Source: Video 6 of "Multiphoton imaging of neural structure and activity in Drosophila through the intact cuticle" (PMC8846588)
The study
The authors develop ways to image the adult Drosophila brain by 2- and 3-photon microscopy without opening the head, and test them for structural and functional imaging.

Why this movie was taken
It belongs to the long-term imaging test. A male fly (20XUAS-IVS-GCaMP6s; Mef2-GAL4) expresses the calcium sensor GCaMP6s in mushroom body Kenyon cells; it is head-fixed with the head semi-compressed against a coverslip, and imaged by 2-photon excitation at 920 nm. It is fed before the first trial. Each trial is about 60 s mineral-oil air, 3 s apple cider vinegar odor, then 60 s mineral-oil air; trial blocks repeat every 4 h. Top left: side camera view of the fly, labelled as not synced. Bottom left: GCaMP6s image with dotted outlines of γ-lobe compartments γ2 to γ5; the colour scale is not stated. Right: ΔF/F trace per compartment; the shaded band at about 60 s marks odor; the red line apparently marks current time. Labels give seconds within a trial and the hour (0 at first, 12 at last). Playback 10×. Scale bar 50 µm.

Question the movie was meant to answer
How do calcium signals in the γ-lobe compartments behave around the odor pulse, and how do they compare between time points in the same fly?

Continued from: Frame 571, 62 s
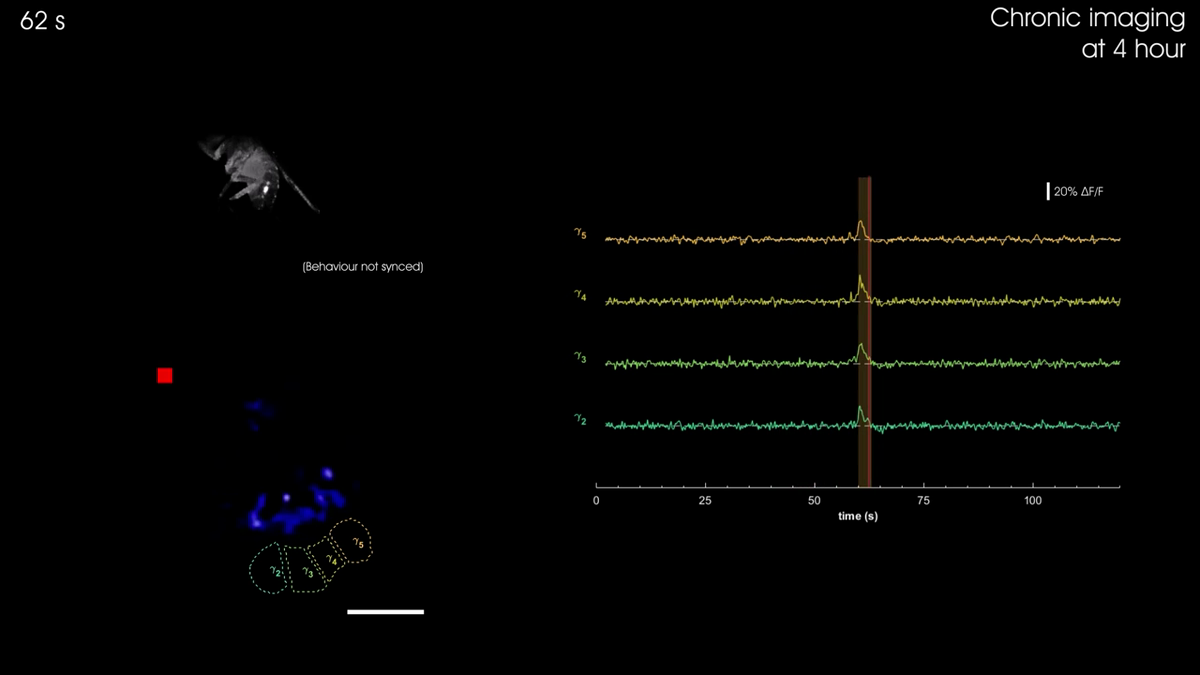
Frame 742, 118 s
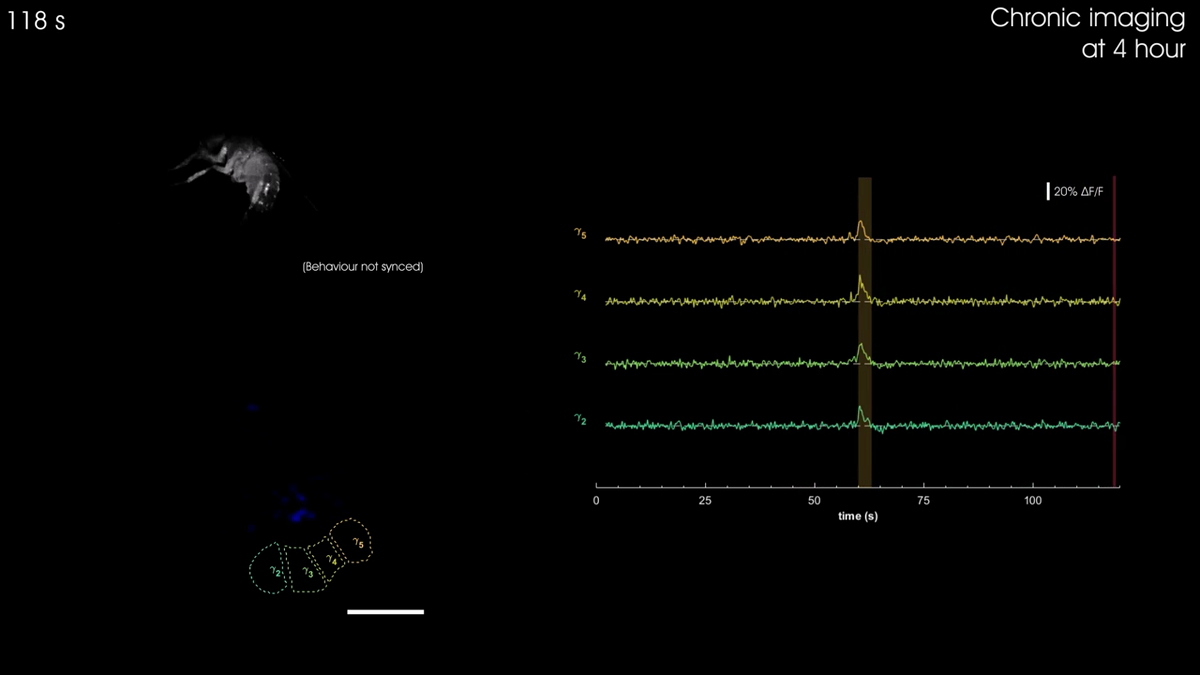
The γ Kenyon cells settle back to rest and stay there through the clean air, so at 4 h vinegar again leaves no sustained or rebound calcium response. All four traces return to baseline within a few seconds, and in fact dip about 2% below it, in every compartment, before recovering by about 68 s and staying flat to 118 s. No such dip followed the 0 h pulse. Because it is shared and exceeds ordinary baseline drift, lingering inhibition could be silencing a little resting activity, but slight brain movement or sensor bleaching after the bright response could also lower the signal.

Weak patches keep appearing in different parts of the lobe, toward γ4–γ5 at 71 s, γ2 at 80 s and near γ3 at 118 s, without trace rises that stand out. Noise near the display threshold still explains them best, though sparse spontaneous spiking is possible.

The spot in the probable vertical lobe returns at about the same place without odor, so only its enlargement during vinegar supports a response there.

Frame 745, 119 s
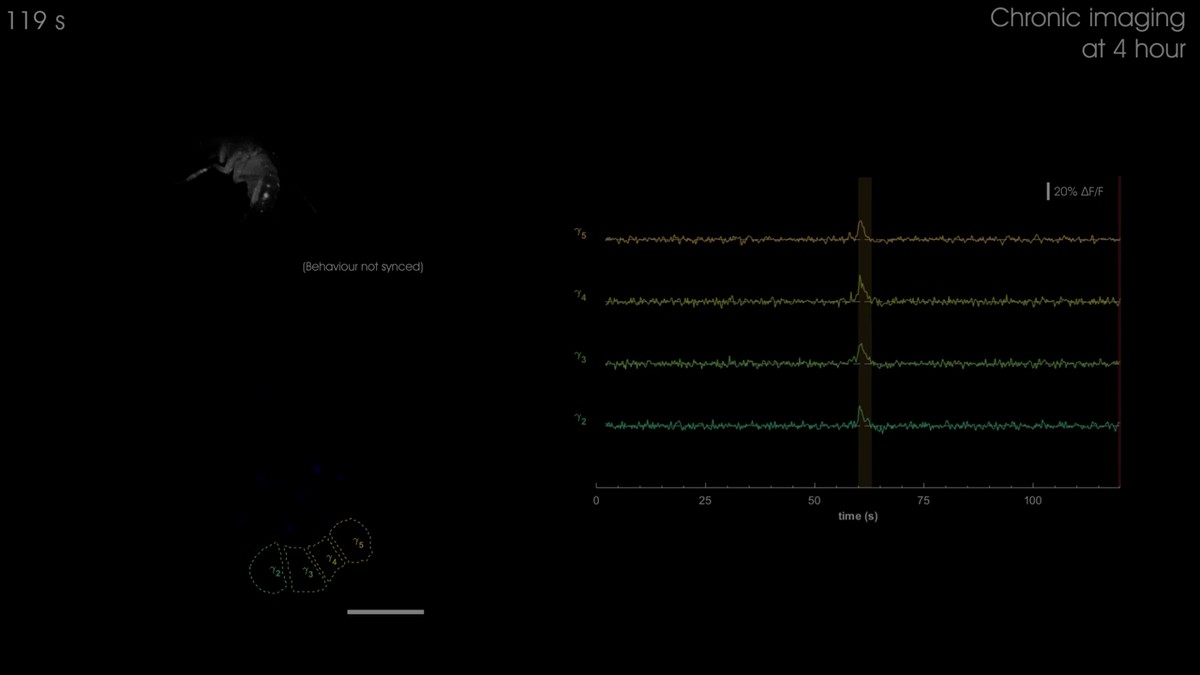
The γ Kenyon cells end the 4 h trial still at rest: all four compartments stay at baseline through 119 s, with no late calcium event. The calcium image dims together with the traces and the fly view as the movie fades out, so the loss of the patch near γ3 says nothing about axonal calcium. The remaining specks fit the shifting noise seen before.

The completed traces help with the stirring before odor. It has two parts. γ5 shares a small bump near 58 s with γ4, and both fall back before the main rise; in γ4 it is a narrow spike, probably too fast for GCaMP6s decay, so slight brain movement or noise may add to it. γ3 instead climbs steadily through 59 s, and the average of all four compartments is higher than in any comparable stretch of rest. An early calcium rise shared by many axons therefore remains the better reading, whatever its cause.

At 4 h, then, the lobe has kept its quiet baseline, brief response and full recovery.

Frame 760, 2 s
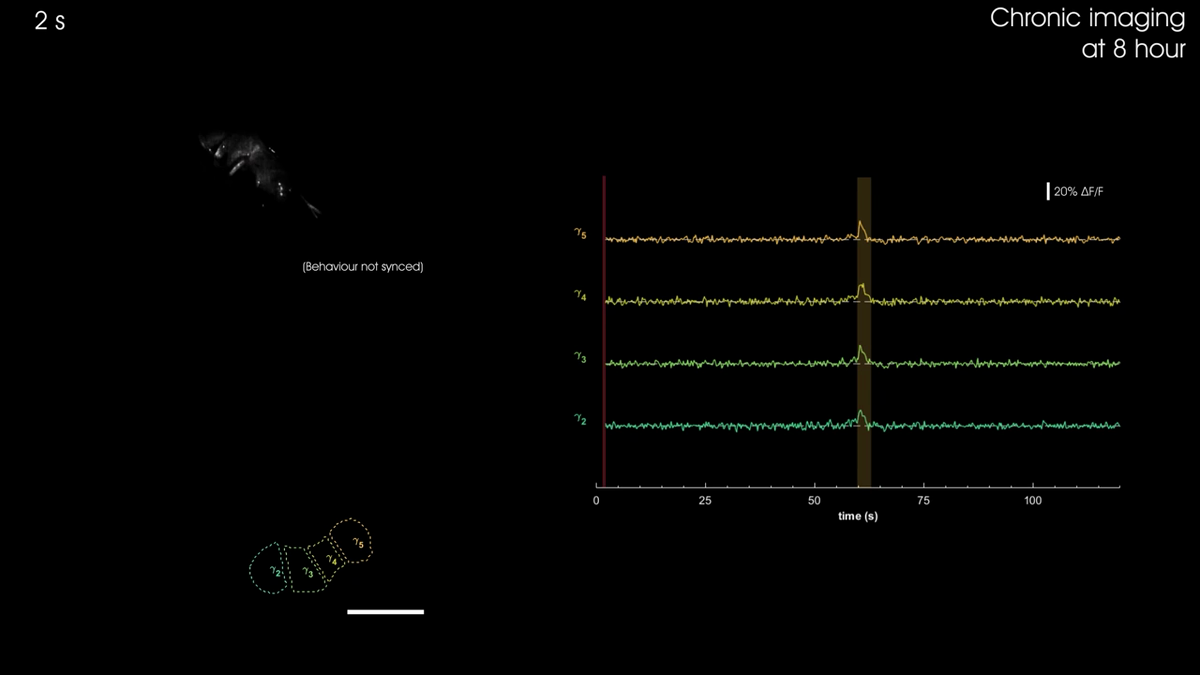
The same γ Kenyon cells still answer vinegar 8 h into the session: the full traces of the new trial again show quiet baselines, a shared rise around the pulse and a rapid return. The route from antenna to axonal calcium entry, and the clearance that follows, have therefore survived another four hours of head compression and repeated imaging.

Peaks are about 17–20% ΔF/F, below 4 h in γ2–γ4 and about equal in γ5. Responses thus do not grow steadily with time since feeding, which weakens the hunger explanation; trial variability fits at least as well, though rundown or bleaching could offset a hunger effect.

A rise of about 4% starts 2–3 s before the odor marker in all four compartments, larger than at 4 h. The authors' companion recording from a walking fly shows the same early rise, about 5%, so it is not peculiar to this fly or to hours of compression. That makes early odor leakage, an airflow cue or a timing offset in the delivery likelier than movement. The calcium image is blank again at 2 s, so it says nothing about resting activity.

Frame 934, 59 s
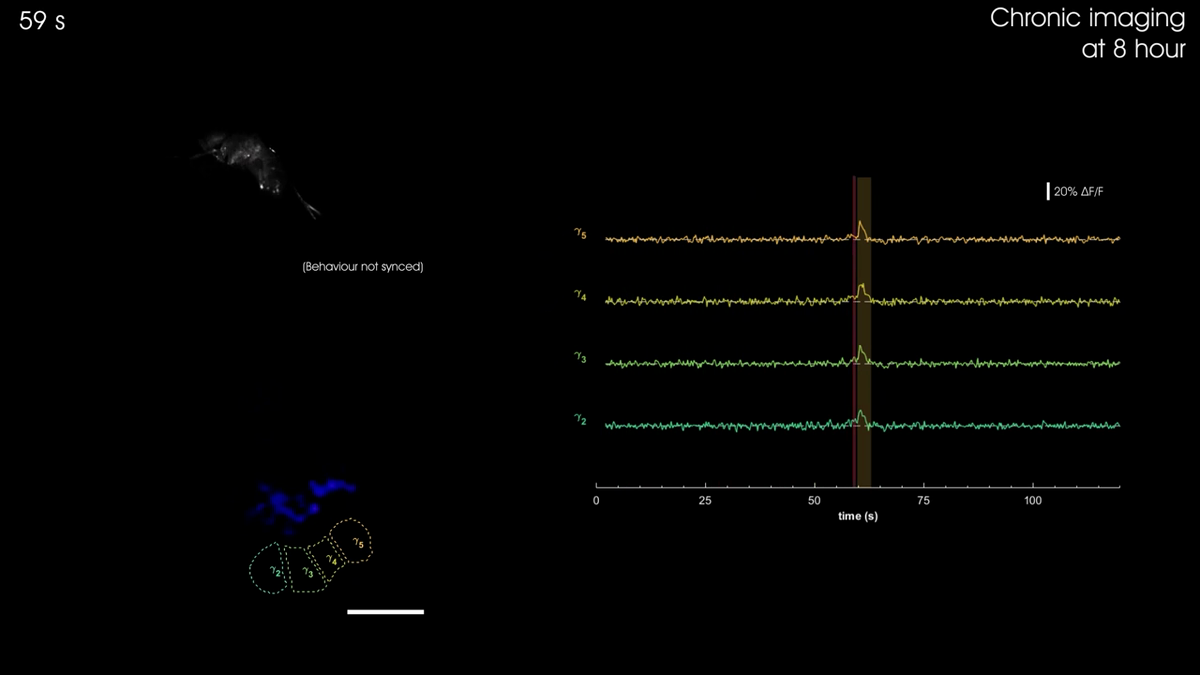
The γ Kenyon cells stay quiet through most of the clean air at 8 h, then begin to rouse just before the odor marker. From 12 to 49 s only isolated spots flicker in changing places over flat traces, so hours of imaging have still not produced obvious hyperexcitability. By 59 s, weak signal spreads through most of the lobe, as a cluster around γ2–γ3 and a strip through γ4–γ5, while all four traces show their early rise.

This is the widest signal of the trial so far, and it follows the path of the axons. The first two trials each had one resting flicker about as wide, so the image alone does not decide; the rise shared by all four traces over 2–3 s is the stronger evidence that many γ axons have gained a little calcium. Probably a little vinegar, or an airflow change from the valve, reaches the antennae early, or the marker is slightly offset. Brain movement remains possible, and nothing here shows that the fly anticipates the odor. No comparable early trace rise was seen at 0 h, so the cause may vary between trials.

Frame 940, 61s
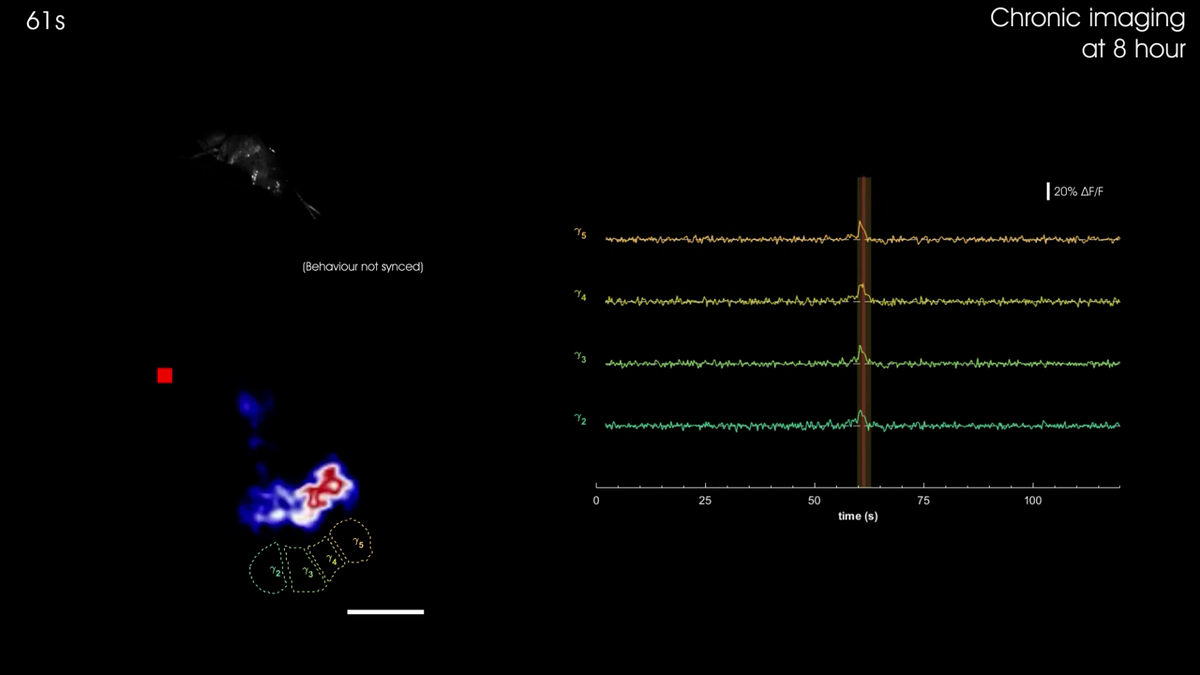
Vinegar now drives the γ Kenyon cells strongly, 8 h into the session. The weak activity at 59 s roughly doubles in extent by 60 s, as the marker comes on, with brighter points around γ3–γ5, then calcium rises steeply along the whole lobe by 61 s. This graded start would fit a little odor arriving early, before the main pulse pushes many more cells past threshold. Because the early signal grows along the same path, brain movement becomes a less likely cause.

Calcium is again highest around γ4–γ5 and weakest toward γ2, for a third trial, although the trace peaks differ only modestly. A fixed cause such as sensor brightness or depth therefore probably contributes.

The probable vertical lobe, dark at 59 s, shows a faint patch at 60 s and a broken column by 61 s, a third response there, smaller than at 4 h but larger than at 0 h. Adult γ axons lack a vertical branch, so α/β or α′/β′ cells are likelier sources. Their later appearance may reflect higher thresholds, or simply dimmer signal.

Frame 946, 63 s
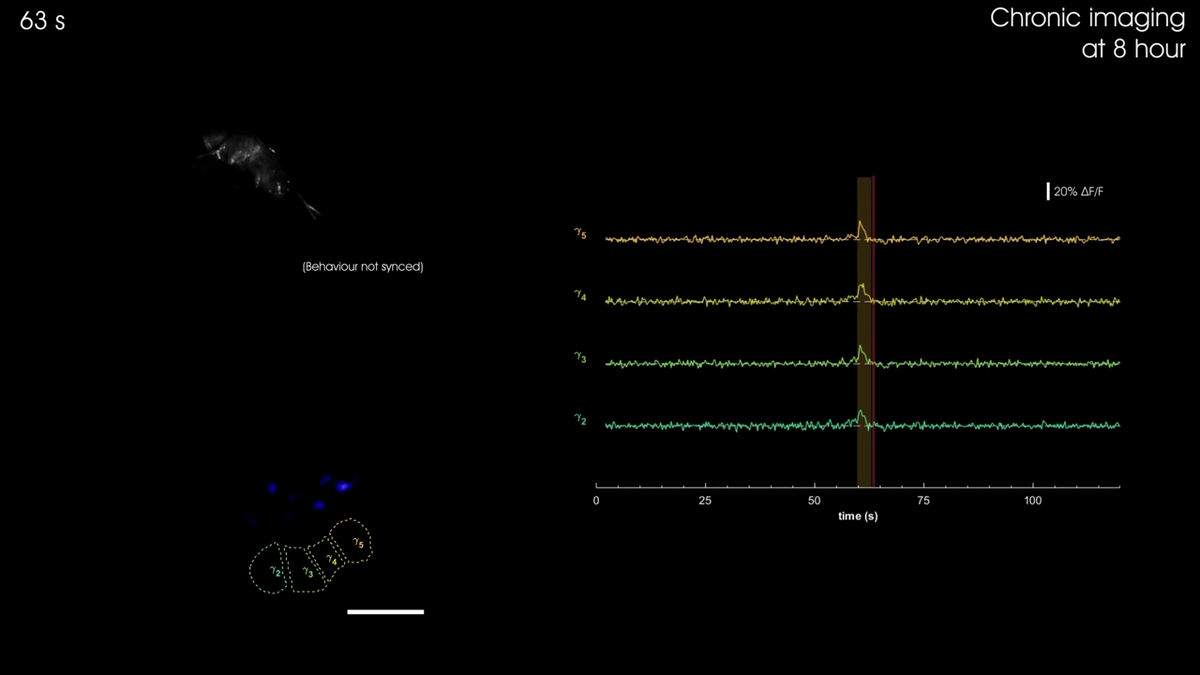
The γ Kenyon cells' response collapses from its peak while the odor marker is still on, the third trial to do so. Calcium remains along the whole lobe at 62 s, as a weaker network brightest near γ4 where the peak was strong, so this is probably residual calcium being cleared and unbinding from GCaMP6s. By 63 s the marker is off, only isolated spots remain, and the traces are near baseline, with no offset response.

The weak early rise did not make the main response end noticeably earlier than at 4 h. That favours a little early vinegar or airflow over a shifted marker. Still, odor at the antenna is not measured; if the plume thinned early, the earlier notes credit adaptation and APL feedback with too much of the decline.

The probable vertical lobe is almost dark by 62 s, ahead of the γ-lobe. Its weaker signal would cross the display threshold sooner, so faster clearance there cannot be inferred.

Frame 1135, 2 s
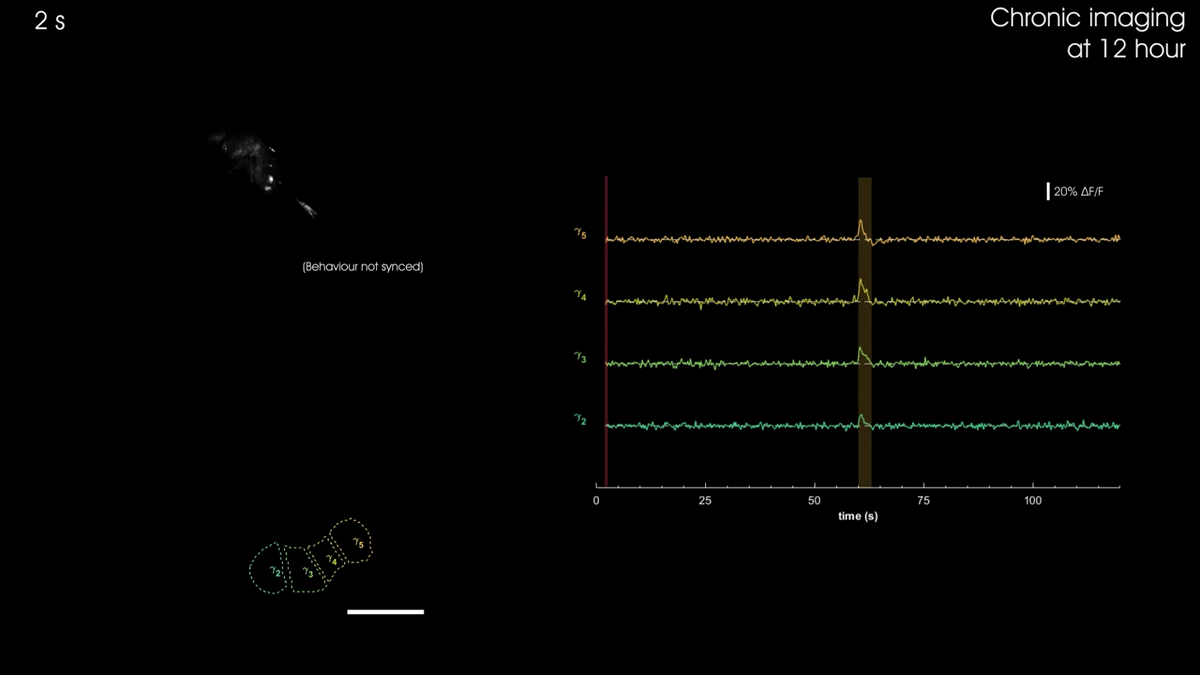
The γ Kenyon cells finish the 8 h trial at rest. After the pulse their traces dip about 2% below baseline in all four compartments around 66 s, as at 4 h, then stay flat with only shifting specks along the lobe. They answer vinegar once more at 12 h, where the full traces show quiet baselines and a brief shared rise around the pulse. After half a day of head compression and repeated imaging, the pathway to axonal calcium entry and the clearance that follows still work, with no sign of progressive failure.

Peaks are about 23–24% ΔF/F in γ4, 20–21% in γ5, 17% in γ3 and 12% in γ2. γ2, and slightly γ3, look weaker than at 8 h while γ4 and γ5 look stronger, so general rundown is unlikely; local modulation, a small focus shift or trial variability could explain it.

The weak rise before odor is almost absent, as at 0 h, so it is not a growing effect of imaging or learned anticipation; variable odor delivery or airflow fits better. γ5 dips about 3% below baseline for roughly 2 s after the pulse, clearly beyond its resting fluctuation, perhaps through lingering inhibition or movement. The calcium image is again blank at 2 s.

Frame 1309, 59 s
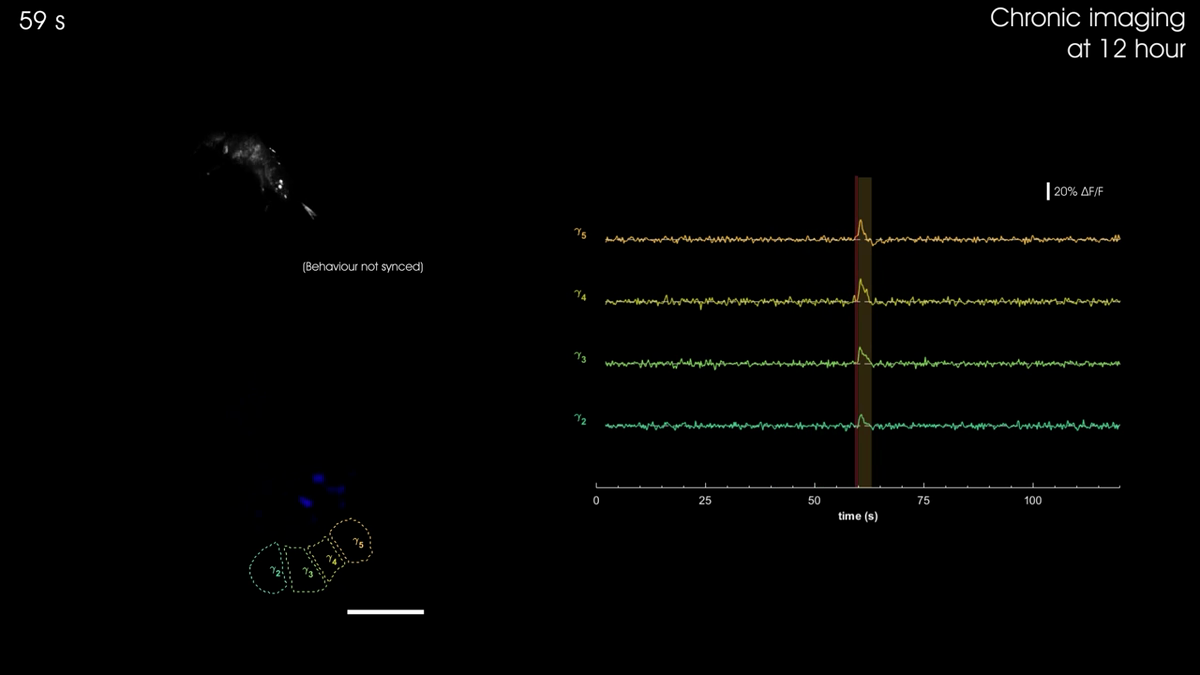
The γ Kenyon cells stay largely quiet through the clean air at 12 h, and the lobe shows no broad rousing just before odor. At 59 s there are only a few weak spots around γ3–γ4, unlike the near-continuous early signal at 8 h, and only γ4 has a tiny bump in its trace. This supports a trial-dependent cause, such as a variable odor leak or airflow, over a response that builds with repeated trials.

Between 21 and 49 s, some patches are brighter or larger than most earlier resting flicker, including a short streak around γ3–γ4 at 49 s, but none recruits the whole lobe and the traces stay flat. A few axons may be spiking spontaneously, though spikes should travel through successive compartments, so local calcium fluctuations, noise or slight brain movement fit at least as well. Flicker covers about half as much area again as in the earlier trials, yet the traces are no noisier than at 0 h, which argues against a much dimmer baseline magnifying noise. No lobe-wide hyperexcitability has appeared after 12 h.

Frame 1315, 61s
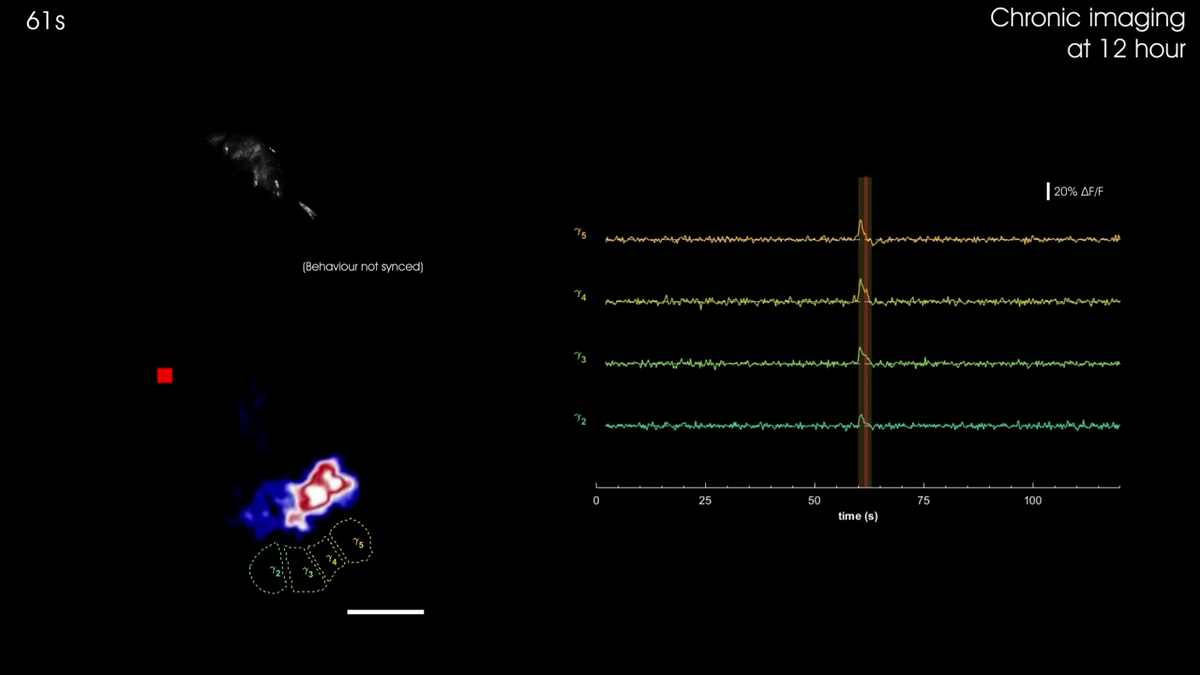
Vinegar recruits the γ Kenyon cells strongly at 12 h, and this time the response rises steeply from near quiet. Only a few spots stand at 59 s, yet by 60 s calcium is high around γ4–γ5, and by 61 s it is intense through γ3–γ5 with a weaker network in γ2. The lack of a slow start again fits variable early odor or airflow at 8 h.

In known anatomy γ spikes enter near γ1–γ2 and travel toward γ5 within milliseconds, so γ4–γ5 brightening first is not spike travel; the stronger regions probably just cross the display threshold sooner. The trace peaks show a similar gradient, with γ2 weakest. The traces crest slightly before the brightest image, so subsecond timing is unreliable.

The probable vertical lobe gains only a faint, broken column by 61 s, far weaker than in any earlier trial. Other Kenyon cells may still respond, but this lobe and γ2 have faded together, and they lie next to each other, at the end of the γ-lobe farthest from γ5. A slight shift of focus or tilt on that side therefore explains both more simply than separate changes in two Kenyon cell populations, though local modulation remains possible.

